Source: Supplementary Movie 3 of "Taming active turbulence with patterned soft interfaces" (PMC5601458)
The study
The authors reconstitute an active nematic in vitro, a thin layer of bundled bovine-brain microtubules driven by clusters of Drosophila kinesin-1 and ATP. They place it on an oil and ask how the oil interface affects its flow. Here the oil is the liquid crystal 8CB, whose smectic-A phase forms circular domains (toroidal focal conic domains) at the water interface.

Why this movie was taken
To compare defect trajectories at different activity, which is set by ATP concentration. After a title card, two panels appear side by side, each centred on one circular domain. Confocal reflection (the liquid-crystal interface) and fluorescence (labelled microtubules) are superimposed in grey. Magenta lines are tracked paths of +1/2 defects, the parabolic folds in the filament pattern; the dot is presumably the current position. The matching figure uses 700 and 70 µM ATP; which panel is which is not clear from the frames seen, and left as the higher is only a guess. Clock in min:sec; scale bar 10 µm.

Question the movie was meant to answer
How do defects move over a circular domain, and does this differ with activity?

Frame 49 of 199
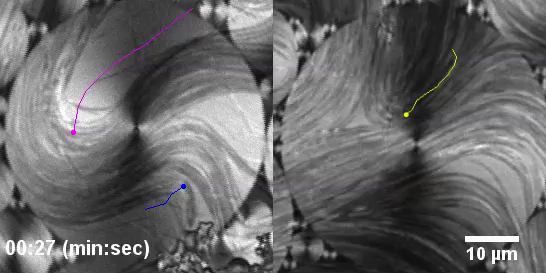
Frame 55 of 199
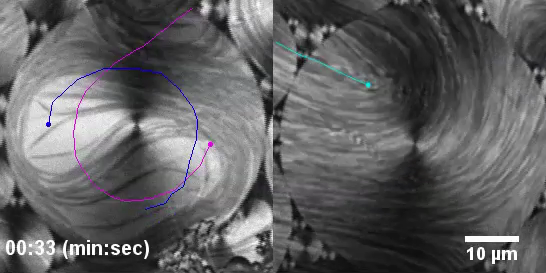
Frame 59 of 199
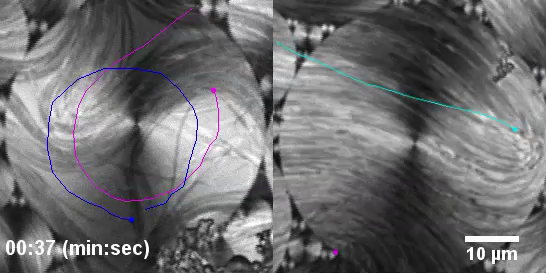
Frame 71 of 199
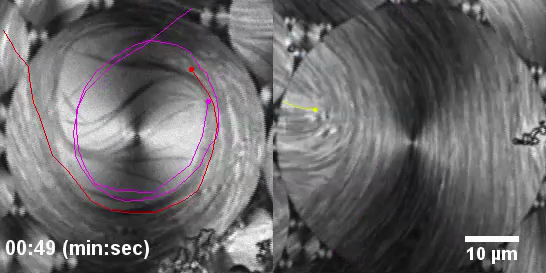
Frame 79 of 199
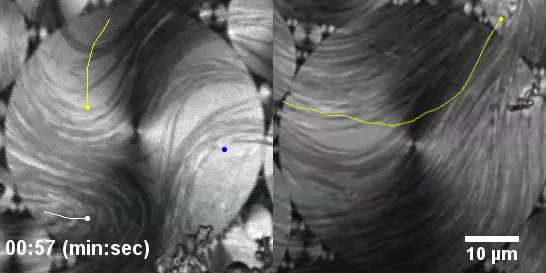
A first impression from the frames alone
Rotor handedness survives repeated loss of the defects that carry it. Seen: sustained orbits at 0:33, 0:49, 0:59, 1:17, 1:49, 2:07, 2:28, 2:40 and 2:51 are all anticlockwise. In between, tracked pairs disappear, the core empties (0:52, 1:54) or a fold crosses straight through (2:15). Concentric smectic layers favour neither sense, and a microtubule nematic has no obvious net handedness at this scale. Meanwhile the right domain changes sense. Inference: memory is stored outside the defects, in residual oil flow, the peripheral bundle ring, or drag from neighbouring domains. Oil momentum alone should decay quickly at this small scale, so the moving ring or the neighbours seem more likely carriers.

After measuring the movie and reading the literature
Swirls keep their turning direction through collapses
A swirl of moving filaments over a round liquid-crystal patch repeatedly breaks up and re-forms turning the same way, as the paper already says, although one brief reversal is visible and what stores the direction was not tested.

The films show microtubules pushed by kinesin motors over round patches of smectic oil. Over a large patch they turn as a swirl whose folds come and go. The first reader noticed that the left swirl always turned anticlockwise, even after its folds vanished, and asked where the memory sits.

What was not tested comes first: no measurement here shows what carries the memory. Neighbour correlation and stop-restart experiments could not be run.

The observation is largely right for this one domain. On the left, 29 of 31 track segments, forming about eight episodes, are anticlockwise; on the right 13 of 19 are. Optical flow agrees on the left for all eight episode means, and it follows the right panel's clockwise spells. The exception lies just before the reader's window: a fold crosses clockwise at 0:15-0:22, and the flow reverses for about six seconds before returning. Other short negative dips occur, but at least two (frames 27-28 and 104-108) happen while tracked folds run anticlockwise, so the method has errors and I do not count them as reversals.

On mechanism the evidence is mixed. The outer ring stayed anticlockwise in 3 of 5 disrupted intervals, including the two empty-core intervals and the straight crossing that the reader named; it did not in the other two. In Movie 5 the single 200 µm swirl collapses about five times and its circulation never changes sign at four radii, though it nearly stops in the innermost and outermost rings. Running frames backwards gives the opposite sign. Of ten dark cores in that field, six never change sense, one flips early and then holds, and three change sense. I presume, but did not verify, that these cores are domains; the three that change have weak mean flow. Three of the seven steady ones turn clockwise and four anticlockwise, so no built-in chirality is needed. Movie 6 tracers turn clockwise by eye.

The simplest reading for the large swirl is that rotation slows but is not interrupted, so new folds are born into a moving band. That is inference from one large swirl. It does not explain recovery after the reversal in the smaller domain, where neighbours, a fixed asymmetry or chance remain open.

The paper states the core finding: handedness, randomly selected, is preserved through episodes of instability (Fig. 5). Figs 3 and 6 plot unsigned quantities. Figs 1 and 4 and the Supplementary figures were not opened as images; word searches of both supplements found nothing on handedness. No closer paper was found; the other one opened concerns wall defects.

Verdict: real with one exception, already in the source paper, low interest.

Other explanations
Drag from neighbouring domains (about 30% as a contributor). For: recovery after the one reversal. Missing: no neighbour correlation was measured; the Movie 3 neighbours are cropped.
Fixed local asymmetry such as the debris at the lower right rim (about 15%). One domain only; not testable.
Intrinsic chirality (under 5%). Against: three clockwise and four anticlockwise mostly steady cores in one Movie 5 field; the paper says the sense is random.
Chance (about 10% for Movie 3 left alone): about 8 dependent episodes in one domain. Low for the big Movie 5 swirl.
Residual oil momentum: negligible at low Reynolds number (established physics).
Track-drawing artefact: unlikely for overall sign, since optical flow agrees for episode means, but the flow has false dips of its own (frames 27-28).

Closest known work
Nearest: PMC5601458 (opened, the source), which states the same finding. Left over as new: only the signed-flow measurement through collapses and the one reversal in Movie 3 left.
PMC9637202 (opened, passages only): active nematic in circular pools with hard walls; a wall defect drifts in either sense with similar likelihood. Different: wall defects, not swirl memory.
PMC8452819 and PMC9894751 (titles and abstract openings only, not opened): simulated circulation of trapped microtubules; chirality control by passive nematic defects. A search for the confined active nematic transition-to-turbulence paper did not return it, so it was not compared.

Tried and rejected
Polar cross-correlation: outer ring locked at zero shift on static background; not used. Full-resolution flow run returned nothing, probably a timeout; replaced by half resolution. Automatic dot linking in Movie 6 gave mixed signs for inner green tracks because the drawn trail was fragmented; these were rejected as linking errors, so Movie 6 rests on stills and a few long clean tracks (blue, frames 52-119, -0.98 turn). Signed tracer velocity through the Movie 6 slow phases was therefore not obtained. Movies 2 and 4 were not measured.

